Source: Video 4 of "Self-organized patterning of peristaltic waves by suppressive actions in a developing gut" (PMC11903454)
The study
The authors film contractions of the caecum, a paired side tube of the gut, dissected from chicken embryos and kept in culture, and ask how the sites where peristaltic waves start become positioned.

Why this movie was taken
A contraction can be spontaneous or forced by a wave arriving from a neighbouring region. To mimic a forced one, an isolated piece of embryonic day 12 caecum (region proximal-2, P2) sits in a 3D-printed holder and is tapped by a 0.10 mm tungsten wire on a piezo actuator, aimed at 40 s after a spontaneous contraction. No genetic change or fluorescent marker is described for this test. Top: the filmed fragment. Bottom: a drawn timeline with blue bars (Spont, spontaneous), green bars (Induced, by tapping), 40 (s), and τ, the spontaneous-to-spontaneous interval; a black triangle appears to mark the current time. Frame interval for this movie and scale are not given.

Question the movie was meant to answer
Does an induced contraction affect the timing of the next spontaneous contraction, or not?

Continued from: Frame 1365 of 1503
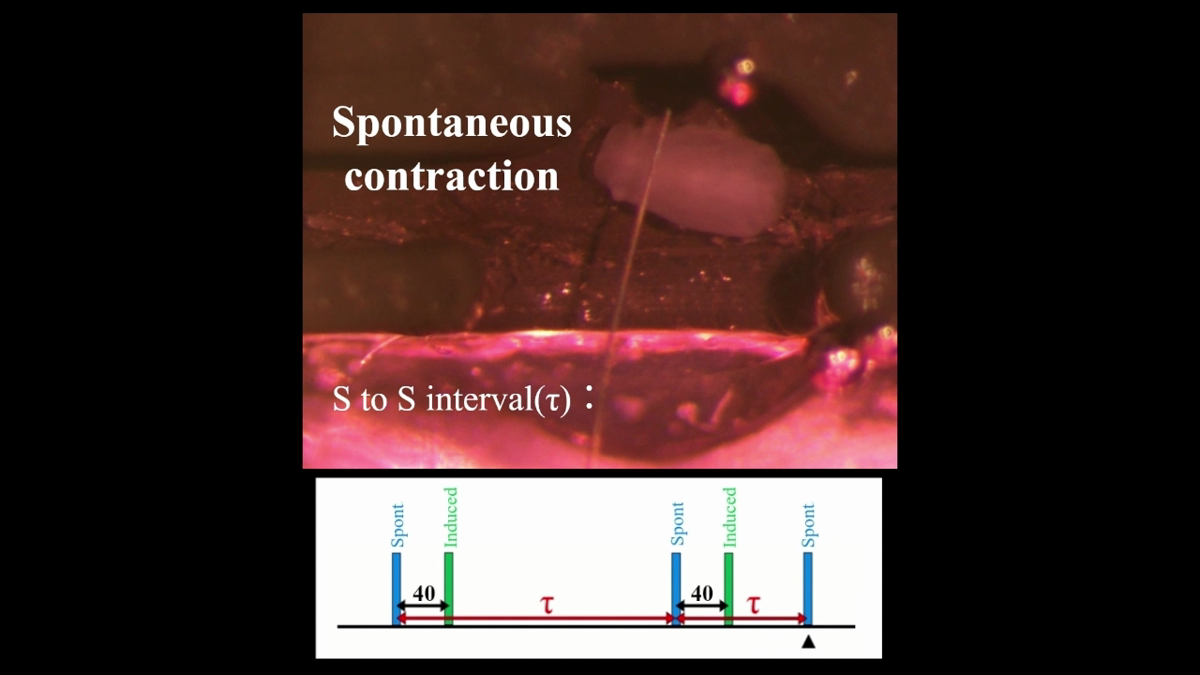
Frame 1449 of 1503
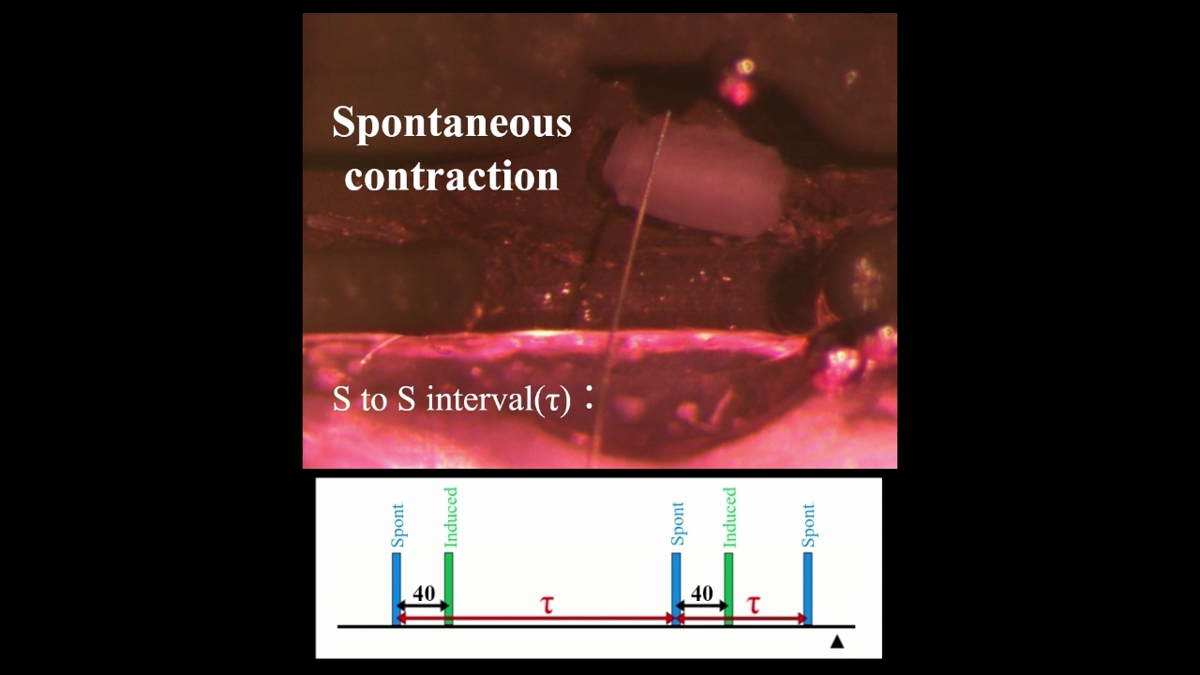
The P2 fragment completes its third spontaneous contraction and partly relaxes (times follow the earlier clock's pace, since none runs here). A ring of constriction again runs from the end near the wire to the far end: the near and middle parts are narrowest at about 3 s, by about 7%, and the far part at about 6 s, by about 8%. The far end has pushed outward by about 4 s after onset, while the near end is still extended, so the tube is longest, by about 14%, at about 5 s. The near end has recoiled halfway by 8 s and nearly settled by 11-15 s; the far end recoils more slowly and still keeps about a third of its extension at 22 s. The wire stays still.

The course closely matches the second spontaneous contraction, although this one came only about 62 s after a forced contraction rather than 177 s. The muscle had therefore recovered enough by then to give a similar response, presumably having cleared calcium and reset its contractile machinery. This fits variation in when pacemaking cells trigger the coupled muscle, rather than in how the muscle responds. It adds no new interval, so the limits on the timing conclusion remain.

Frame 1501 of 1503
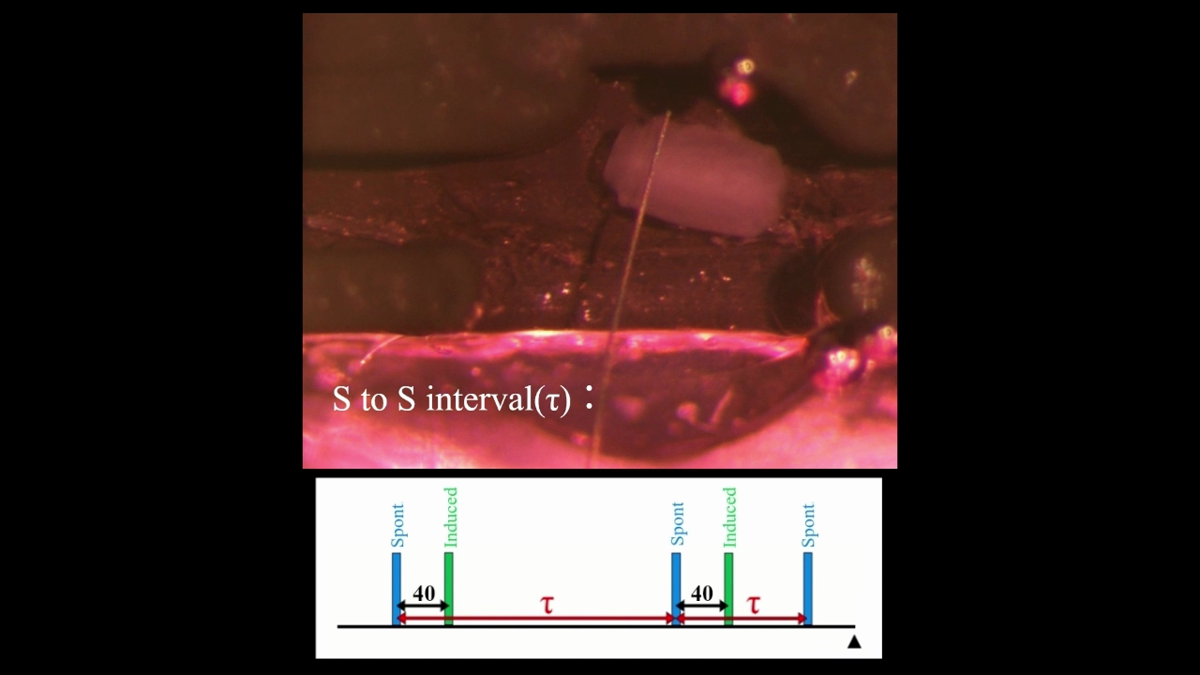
The P2 fragment recovers quietly after its third spontaneous contraction: from about 22 to 36 s the wire is still, no further contraction appears, and the tube shortens by only about 1% more, mostly at the far end. The circular muscle is in the same slow tail of relaxation as after the first two spontaneous contractions and has not reached its shortest resting length when the movie ends. Underneath, calcium stores and ion channels are probably still recovering, while pacemaking cells begin another hidden build-up. The recording ends before a 40 s tap would be due, so this cycle gives no third test and no untapped interval.

Waits of about 177 s and 62 s after similar forced contractions argue against a reset to one fixed period, but not against a reset of a variable rhythm. The fragment's muscle responds to a poke and later contracts on its own. To show that pacemaking ignores the poke would take many tapped and untapped cycles, ideally with taps at different delays.

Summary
The isolated P2 caecal fragment generates contractions without neighbours and also contracts when poked. All five contractions are small peristaltic waves: a shallow ring, 5-9% narrower than the resting tube, crosses from the end near the wire to the far end in about 4-6 s, and the tube lengthens by 12-16%. Circular muscle coupled from cell to cell probably carries the wave through calcium, which was not imaged. Smooth muscle can start such waves itself; in chick intestine interstitial cells of Cajal become active pacemakers around day 14 (PMC9465477), so muscle is the likelier pacemaker here.

The authors' clock starts at the first spontaneous contraction. A tap at about 39-40 s is followed by lengthening from 42-43 s and recoil over about 50-58 s. No contraction follows until about 217 s, when the second spontaneous one restarts the clock. A second tap at about 38-40 s brings lengthening from about 42 s and recoil over about 50-58 s. The third spontaneous contraction comes at about 101 s. After each contraction the last few per cent of the lengthening take up to about a minute to disappear; the movie ends about 36 s into the last recovery.

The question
The movie answers partly. A tap-induced contraction neither prevents a later spontaneous one nor resets the rhythm to one fixed period: similar contractions about 40 s into the cycle (frames 317-405 and 1125-1217) were followed by spontaneous ones about 177 s (frames 973-981) and 62 s (frames 1361-1365) after the taps.

It does not show that the induced contraction leaves timing unchanged. A variable rhythm could be delayed, advanced or reset and still give these two waits. In another movie of this paper (Video3) an untapped P2 fragment contracts 27 times in 20 min, at intervals of 12-60 s with a median of about 45 s. Both tapped intervals here, 217 and 101 s, are longer than all of those. Taps may thus lengthen the wait, or this piece, from a different preparation, may simply be slower. With two tapped intervals, one delay and no full untapped interval from this piece, an effect and no effect both remain possible.

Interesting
The ring started at the end near the wire in all five contractions, spontaneous and induced. In the Video3 fragment most rings start at the proximal end, and most one-way caecal waves at day 12 run proximal to distal (PMC8874353). So the end near the wire may be the proximal end and more excitable. I am confident of the order, not of the cause or orientation. Calcium imaging and tapping the other end would help.

The muscle answered a tap 40 s after a spontaneous contraction, yet took 101-217 s to contract again by itself. Its refractory period is thus probably shorter than its own cycle; 10-60 s is given for embryonic chick intestine (PMC9465477). The mechanism that sets the wait is a guess. Taps at 5-40 s with calcium imaging would map recovery.

The piece was still shortening when the movie began, much as it does about 15 s after the other contractions. It had probably contracted just before, which would make the interval before the first label only about 60 s, although an earlier tap cannot be excluded. If so, both tapped intervals were longer. Confidence is low; long untapped recordings of the same piece before and after taps would test it.

